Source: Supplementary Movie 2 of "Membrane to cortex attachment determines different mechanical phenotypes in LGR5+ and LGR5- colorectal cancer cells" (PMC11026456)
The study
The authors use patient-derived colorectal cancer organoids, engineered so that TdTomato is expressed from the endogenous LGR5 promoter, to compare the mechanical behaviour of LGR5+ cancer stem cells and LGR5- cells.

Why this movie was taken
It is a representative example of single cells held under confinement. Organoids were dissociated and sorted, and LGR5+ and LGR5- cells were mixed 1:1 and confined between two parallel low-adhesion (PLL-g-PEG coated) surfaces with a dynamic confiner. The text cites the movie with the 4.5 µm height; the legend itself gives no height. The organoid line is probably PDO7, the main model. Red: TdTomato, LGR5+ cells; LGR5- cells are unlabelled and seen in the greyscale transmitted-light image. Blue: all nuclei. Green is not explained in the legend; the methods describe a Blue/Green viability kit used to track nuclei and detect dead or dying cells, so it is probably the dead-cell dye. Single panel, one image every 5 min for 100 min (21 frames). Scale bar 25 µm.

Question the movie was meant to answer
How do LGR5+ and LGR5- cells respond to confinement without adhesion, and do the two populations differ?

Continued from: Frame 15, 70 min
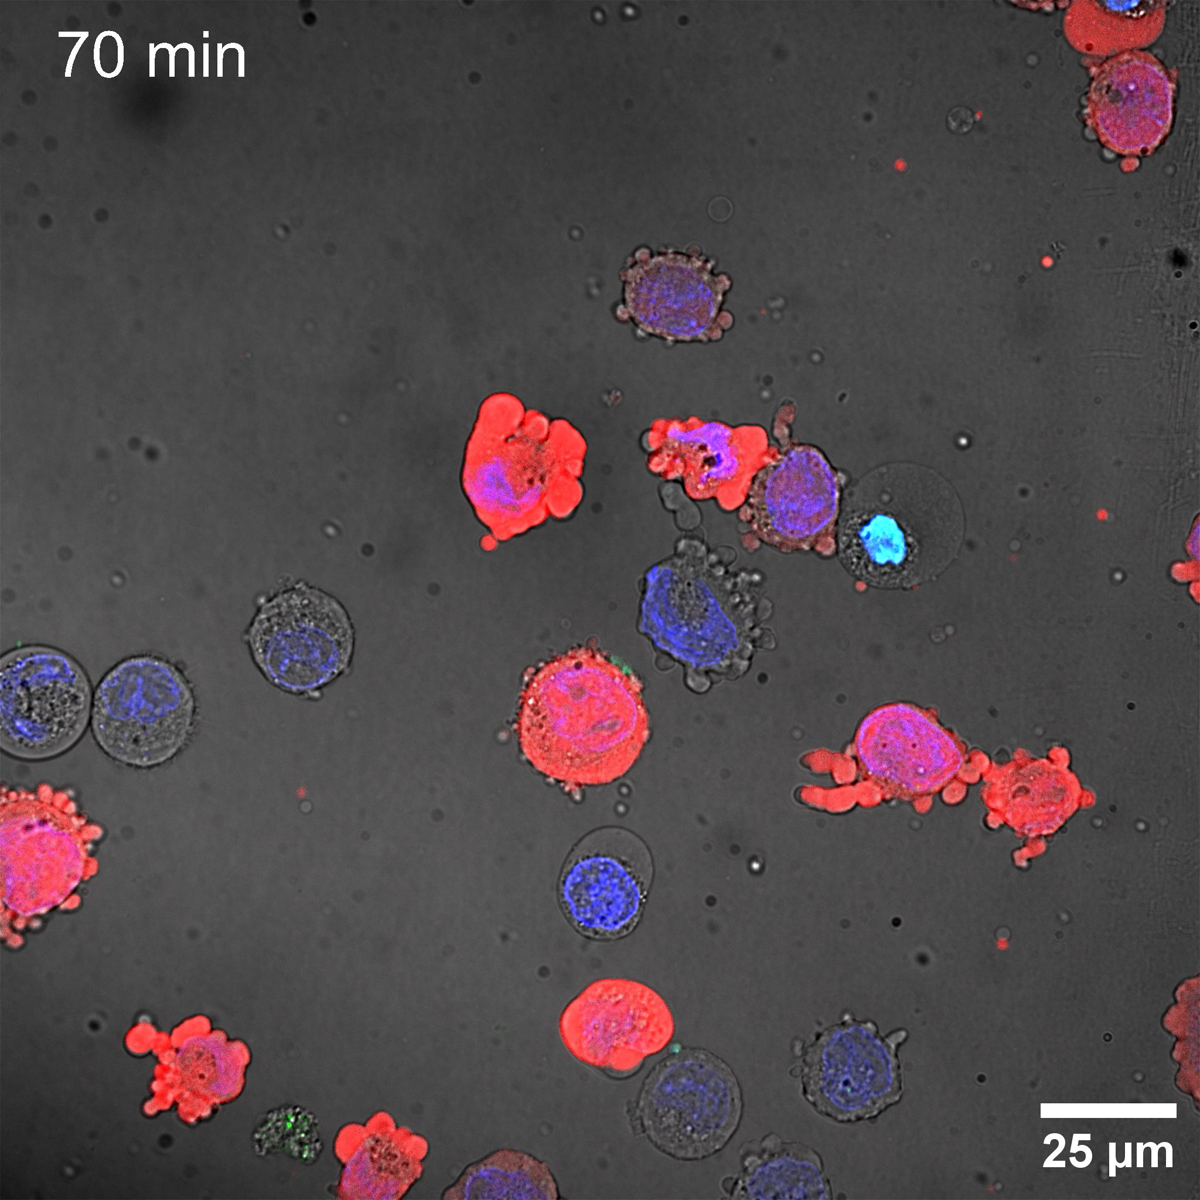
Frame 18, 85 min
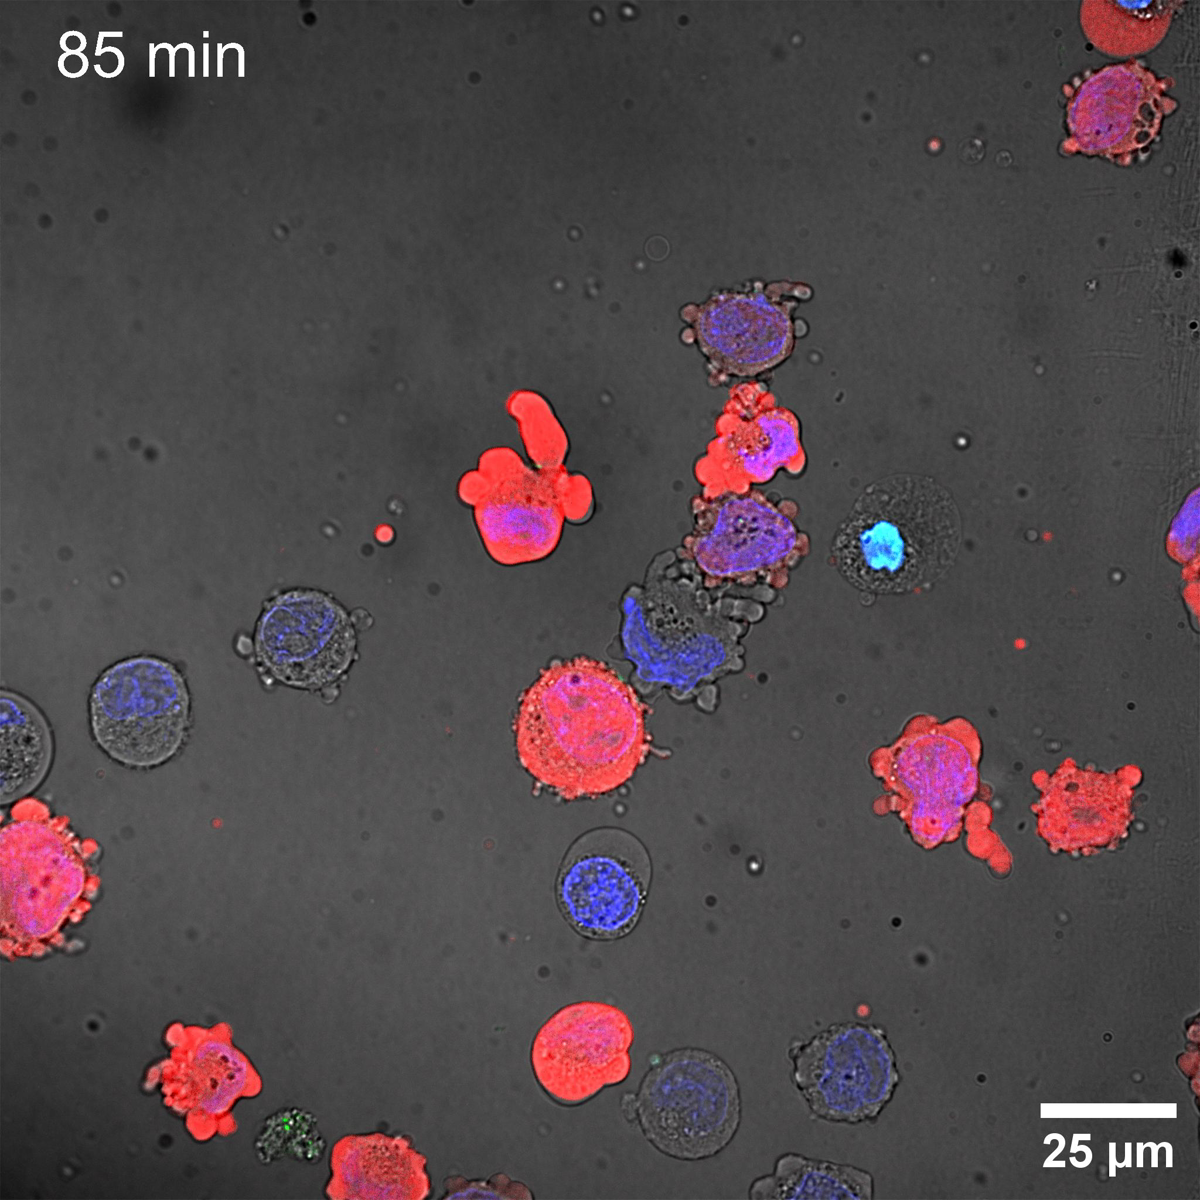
One LGR5+ cell now crosses the field faster than any tracked neighbour. This strongly TdTomato-positive cell is in view only at 75 min, its centre about 55 µm from the nearest field edge, so it averaged roughly 10 µm/min or more both arriving and leaving. It has one broad smooth lobe, a mid-body nucleus and a narrow crumpled rear. This resembles stable-bleb migration, in which rearward cortical actomyosin flow pushes by friction; in zebrafish progenitors under 2D confinement such cells averaged about 17 µm/min on fibronectin but stayed in place on PEG (PMC4328143). Neighbours shift far less, making bulk flow an unlikely sole cause, but one image cannot show its direction, persistence or whether it was partly carried.

By contrast, the LGR5+ cell left of the central group points a necked lobe toward the large LGR5- cell at 80 min, then almost oppositely at 85 min, with little net travel: its polarity does not persist. The LGR5- cell's nucleus bends sharply as its vesicle-rich hollow expands.

The dye-positive cell's clear blister fills with granules from 80 min, probably because its internal cytoskeletal barrier is breaking down. The dye-negative blistered cell stays unchanged.

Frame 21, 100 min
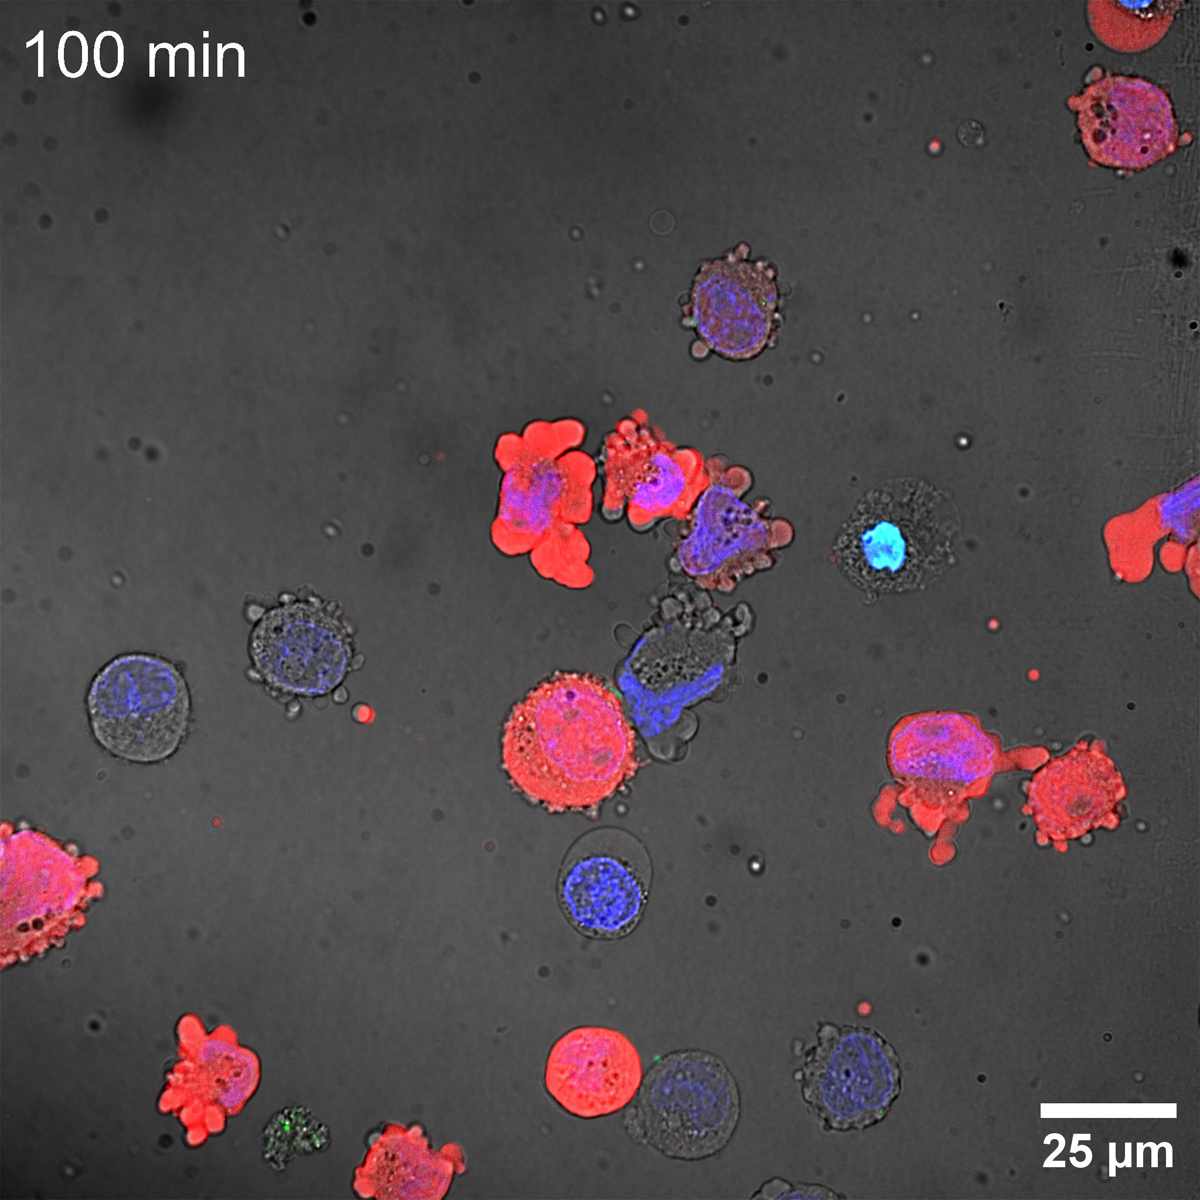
After 100 minutes, the cells still have not settled into one shape. The LGR5+ cell left of the central group keeps reversing: its lobe, directed away from the large LGR5- cell at 85 min, points toward it at 90, then gives way to lobes around the rim by 100. Cytoplasm is probably pushed toward whichever cortical site is weakest. The late-responding, strongly LGR5+ cell becomes smooth and round again by 95 min, so its response was reversible. It ends about 27 µm from where it first lobed: it held nearly still while round, moved slowly while lobed and stops as it rounds up, which suggests but does not prove that lobing moved it.

The small LGR5+ cell shifts roughly its own diameter, while its weakly positive neighbour moves little but its nucleus becomes triangular. The large LGR5- cell extends two arms by 95 min and loses them by 100, its nucleus now folded into a V around vesicle-rich cytoplasm.

The dye-positive cell's remnant grows ragged without bleb turnover. The static blistered cell remains dye-negative. Overall, both populations bleb; large lobes look commoner in LGR5+ cells, but overlap and small numbers prevent a firm comparison.

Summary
These single colorectal cancer cells carry confinement without neighbours or firm grip. Pressure probably pushes membrane out where the actomyosin cortex is weak, and rebuilt cortex pulls it back, although neither actin nor myosin was imaged. Many cells already bleb at 0 min, and by 10 min lobes have vanished and reappeared elsewhere, so blebbing is active. Some smooth cells join late: two LGR5- cells by 25 min and a strongly LGR5+ cell at 40 min, the latter round again by 95 min. Shapes interconvert. The isolated LGR5+ cell squeezes its nucleus through its own neck between 10 and 20 min, stays necked to 55 min, and blebs around its rim by 70 min. Shape change seldom produces much travel, and some displacement is probably passive: the dye-positive cell and a clear-rimmed, bleb-free LGR5- cell are also carried. One LGR5+ cell, seen only at 75 min, must have moved at roughly 10 µm/min or more. The dye-positive cell does not bleb actively: its clear blisters merge by 40 min and granules fill the blister from 80 min. Its apparent brightening at 65 min coincides with a focus change and is not evidence of leakage.

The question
Partly answered. Both populations respond to low-adhesion confinement by dynamic, reversible blebbing, and both contain cells that switch late (25 and 40 min). By eye, seven of nine strongly LGR5+ cells form large lobes, necks or arms at some time. Five of seven LGR5- cells without blisters at the start also bleb, but only the large one builds an arm as long as its own diameter (about 22 µm at 45 min). The difference is therefore suggestive. The fastest traveller here was LGR5+ (75 min), but speed is not exclusive to that state: a companion movie of the same study tracks an LGR5- cell at roughly 7–10 µm/min. Few cells, intermediate reporter levels, drift, contacts and an unstated height prevent a firm comparison. There is no unconfined control, and the movie measures neither stiffness nor contractility.

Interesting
First, nuclei in the large LGR5- cell and the small LGR5+ cell bend around vesicle-rich cytoplasm, and the large one folds from 75 min into a V by 100. Its broader look at 65–70 min coincides with the focus change, so relaxation is uncertain. Packed organelles, or a centrosome-centred cytoskeleton, may indent a soft nucleus. The cause is a guess; imaging lamin, microtubules and lysosomes, with microtubule or myosin inhibition, would test it.

Second, one LGR5- cell keeps a clear blister and compact nucleus almost unchanged for 100 min without dye uptake, and another gains a clear rim around a granular core by 25 min and then drifts without blebs. They may be dying with intact membranes, or alive but unable to rebuild cortex. I am unsure which; caspase and ATP reporters with an actin label would separate these. On an LGR5+ cell at the field edge, similar balloons are filled with TdTomato and fuse by 55 min, so clear blisters may hold cytosol rather than only water.

Third, TdTomato-filled fragments appear among the cells by 10 min and remain visible later. Blebs probably pinch off, losing membrane and cytoplasm, although I saw no clear scission and debris from sorting is possible. Faster imaging with a membrane dye, plus myosin inhibition, would show their origin.

